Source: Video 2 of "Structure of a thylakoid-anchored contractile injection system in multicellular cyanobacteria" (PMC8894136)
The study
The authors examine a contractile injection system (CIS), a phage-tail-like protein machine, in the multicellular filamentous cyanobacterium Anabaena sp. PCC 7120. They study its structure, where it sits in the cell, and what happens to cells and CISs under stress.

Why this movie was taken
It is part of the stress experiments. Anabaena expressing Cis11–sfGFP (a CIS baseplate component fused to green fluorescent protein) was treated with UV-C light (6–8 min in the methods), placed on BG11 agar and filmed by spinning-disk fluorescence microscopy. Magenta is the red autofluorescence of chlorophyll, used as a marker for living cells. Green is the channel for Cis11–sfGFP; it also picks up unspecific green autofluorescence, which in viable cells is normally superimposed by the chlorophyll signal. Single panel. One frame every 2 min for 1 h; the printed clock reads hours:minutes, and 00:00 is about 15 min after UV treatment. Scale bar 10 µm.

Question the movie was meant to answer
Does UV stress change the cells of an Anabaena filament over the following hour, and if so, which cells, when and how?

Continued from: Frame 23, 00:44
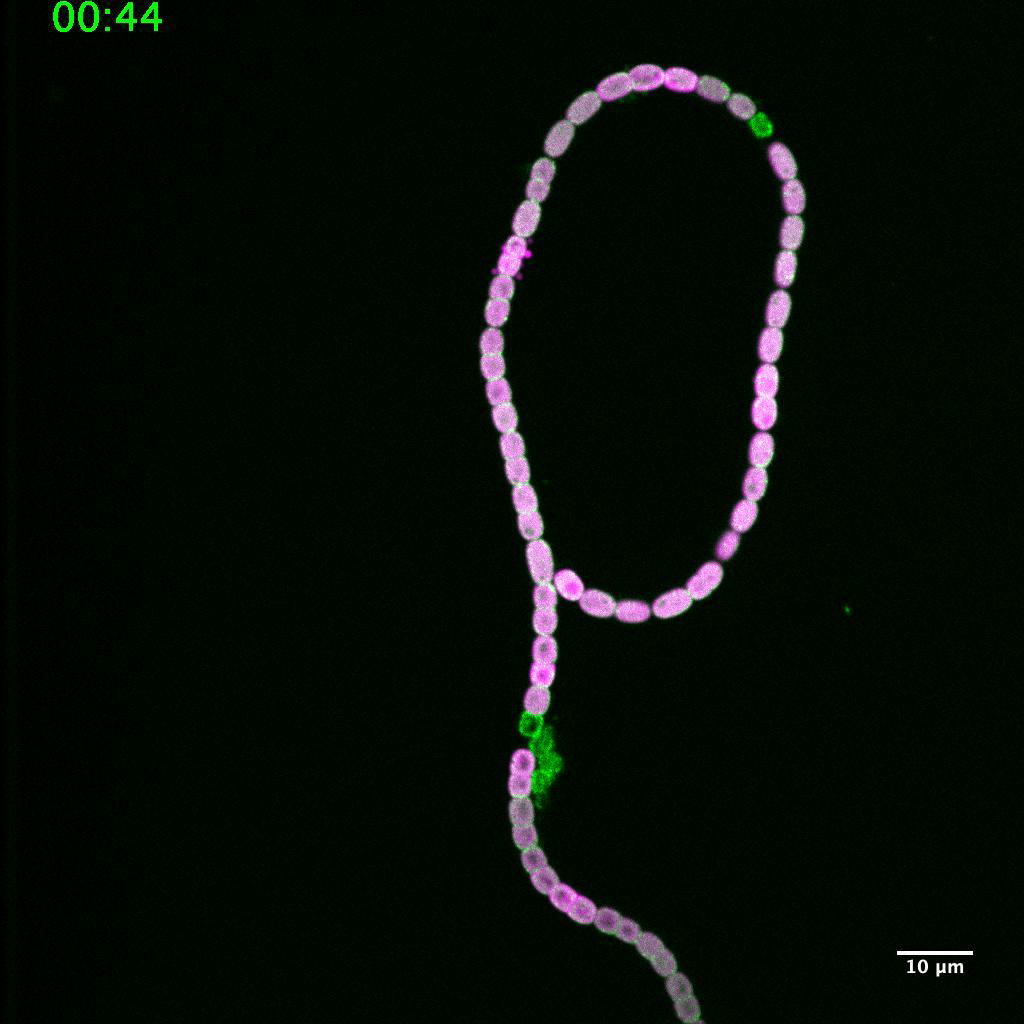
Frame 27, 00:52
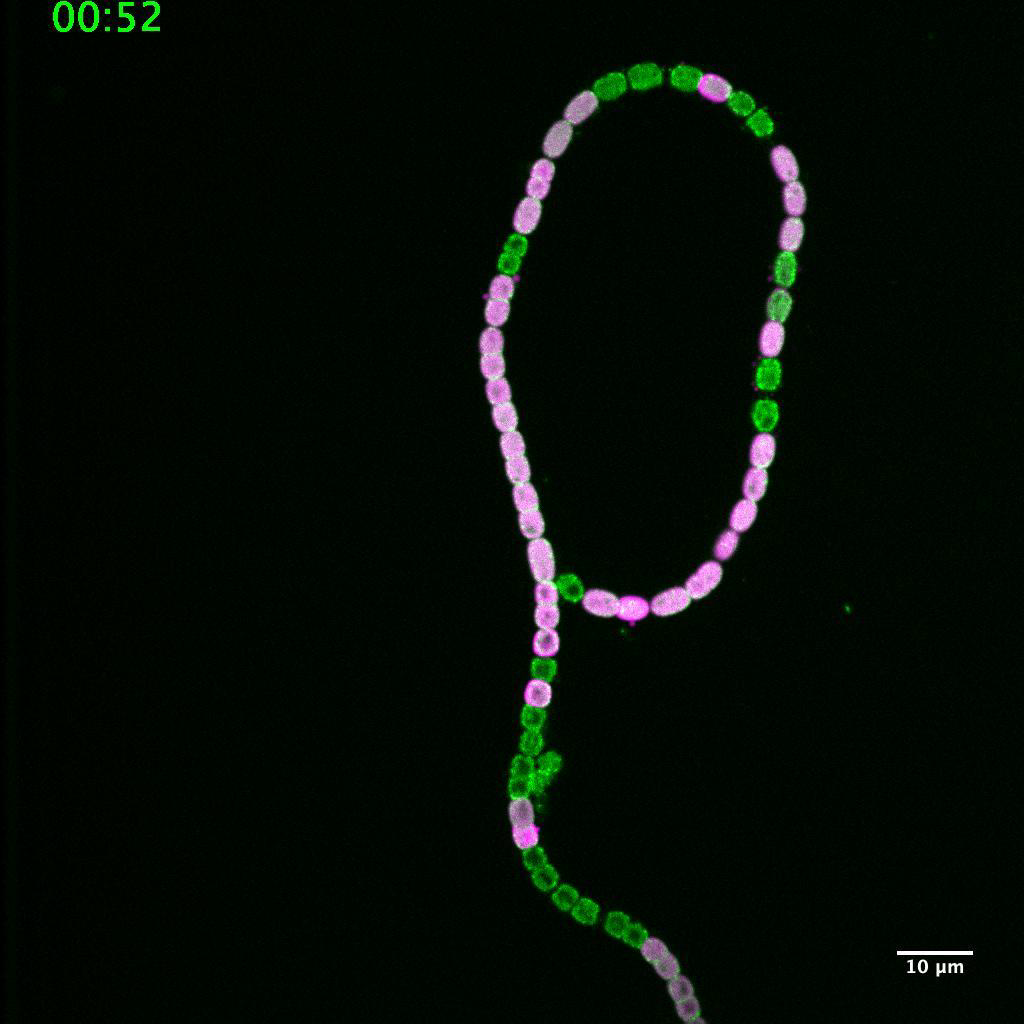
Death now sweeps through much of the filament: twenty cells lose their chlorophyll signal in eight minutes. Nearly every cell that had brightened at 00:44, including the loop's free end, becomes a ghost within two to six minutes, which strengthens the case that brightening marks failing photosynthesis shortly before collapse.

Death is clustered along the chain, but for more than one reason. At the loop's top one cell loses its signal first and both neighbours follow within two minutes, yet all three were already bright together, so the first death did not start the others. Farther down the chain a bright pair dies by 00:48, and the flanking pairs, which brighten only from about 00:44–00:46, die by 00:50–00:52; local spread, perhaps through septa or leaked contents, is plausible there. Survivors between ghosts, and a long living run of the loop's flank, show that individual tolerance still matters.

As cells die, the GFP-channel signal keeps roughly its earlier level but gathers into a patchy rim, which could include Cis11–sfGFP left with membranes; autofluorescence remains possible. Ghosts keep cell-sized outlines and become slightly shorter and rounder as gaps widen, suggesting that turgor is lost while the wall largely holds.

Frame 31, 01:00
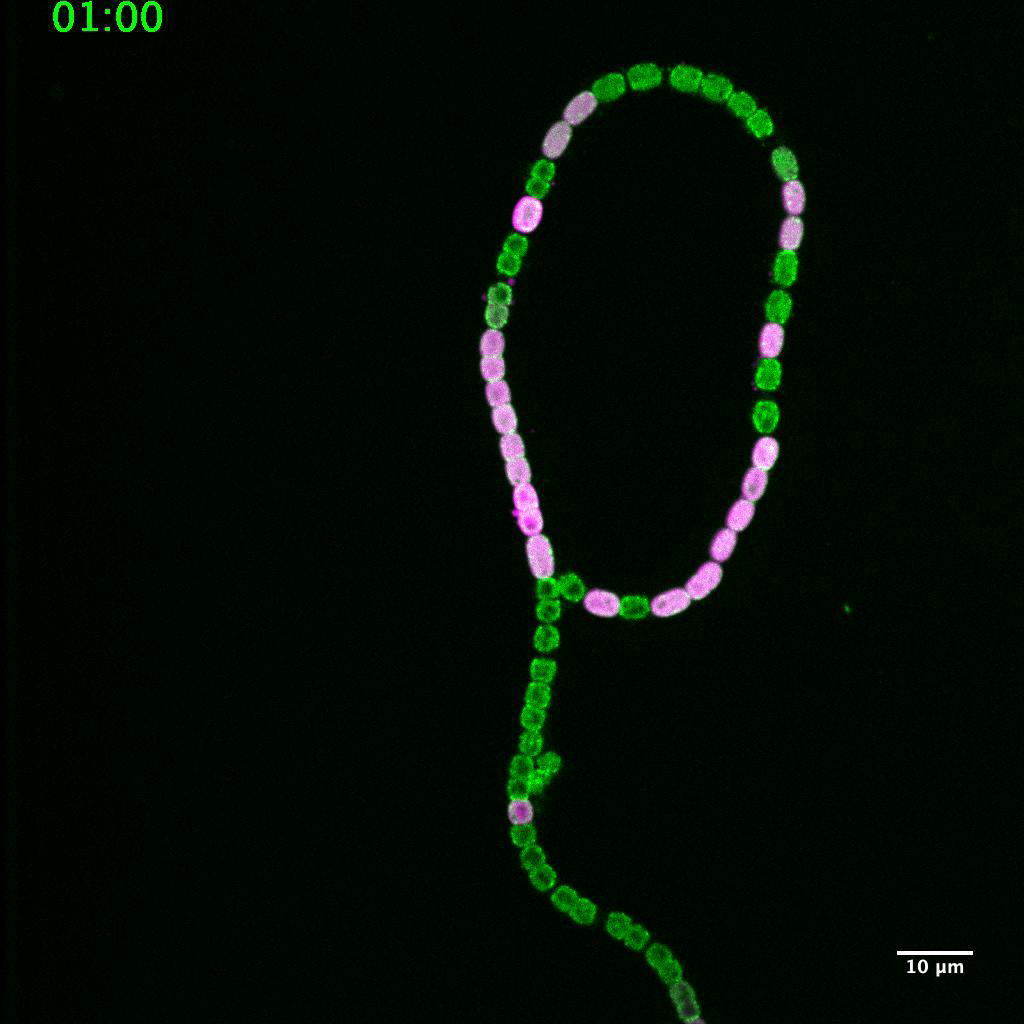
Death now nearly clears the lower chain: sixteen more cells lose their chlorophyll signal, and only one cell beside the old debris still holds chlorophyll among the clearly visible cells below the loop. That cell has become small and round with its chlorophyll toward the centre; its signal brightens at 00:56–00:58 and then falls by about a quarter, so it is probably entering the same failure rather than tolerating the stress.

Cells keep following the same course. Paired cells on the loop's flank and at the chain's lower end brighten together, then lose chlorophyll within about two to four minutes, which suggests that sisters share a physiological state or coupling. By 01:00 another pair brightens and blebs between living cells, so local spread cannot explain every death.

Two paler cells beside the loop-top ghosts survive throughout although their GFP-channel signal had risen like that of their neighbours, so the earlier slow shift did not by itself predict imminent death. Ghosts mostly keep their outlines, probably because the wall and some membranes persist. Their GFP-channel signal still cannot show whether CISs remain or fired.

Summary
Anabaena cells photosynthesise individually but share an outer membrane and communicate through septal junctions, so stress can act within each cell or pass between neighbours. The long filament looked intact about 15 min after UV (00:00), while a weak cell in a separate two-cell fragment died by 00:06 and its partner by 00:08. From the start until about 00:42 the GFP-channel signal of living filament cells climbed by roughly three quarters while chlorophyll signal held or rose slightly, so this was a gain in that channel and not pigment loss. The first filament cell brightened in chlorophyll from about 00:28 to 00:32, lost that signal and was a hollow ghost by 00:36; a second, far from it, blebbed and died by 00:40. Twenty more died at 00:46–00:52 and sixteen by 01:00. By then 38 of 61 visible filament cells had lost chlorophyll signal, including nearly the whole lower chain, while runs of loop cells survived. Failing photosynthesis followed by membrane failure probably explains the sequence. Thylakoid sheets need not disperse, since the study's tomogram of a ghost cell still shows them. Persisting outlines and widening gaps suggest lost turgor within a largely retained wall.

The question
Yes: cells of the filament change drastically within the hour, turning one by one or in pairs from chlorophyll-positive cells into hollow, slightly shortened ghosts without chlorophyll signal. The movie answers clearly which cells, when and how they change in appearance: none in the filament by 00:28, one by 00:36, two by 00:40, and mass loss from 00:46 to 01:00. It answers only partly whether UV is the cause, because no untreated filament imaged the same way is shown and imaging light could add damage. In Nostoc, UV is known to make cells of a filament lyse and lose their red autofluorescence [PMC9722847]. It does not show what CISs do. GFP-channel signal does not rise at death but gathers into a patchy rim, and it may be Cis11–sfGFP, autofluorescence or both. In the study's other time-lapse, a mutant without CISs also forms ghosts after UV, so CISs are not required for ghost formation.

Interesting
1. Of 38 dying cells, 35 brighten in chlorophyll, typically about six minutes before losing it, some while blebbing. Absorbed light may no longer drive photosynthesis, or phycobilisomes may detach. The sequence is clear but the cause is only probable, because shrinkage could also concentrate pigment. Single-cell fluorescence spectra with a membrane-permeability dye would test this.

2. Adjacent cells die closer in time than chance: neighbours differ by 5.7 min on average, against 9.1 min if the cells are shuffled. Sisters may inherit similar damage or reserves, or share signals through septa. In Nostoc, UV kills mainly single cells when junctions can close, but clusters when they cannot [PMC9722847]. I am fairly confident of the clustering, but not of the reason. Lineage tracking before UV and septal-junction mutants would separate these.

3. Survival is regional: the lower chain, dimmer at 00:00, nearly all dies, whereas much of the brighter loop flanks lives. Its cells are dimmer in both channels and its ghosts stay dimmer in the GFP channel, so uneven illumination or focus probably explains much of the dimness and pigment content is not established as the cause. If illumination is weaker there, imaging light alone would predict the opposite pattern. Calibrated fluorescence across many filaments, with and without UV, would test it.

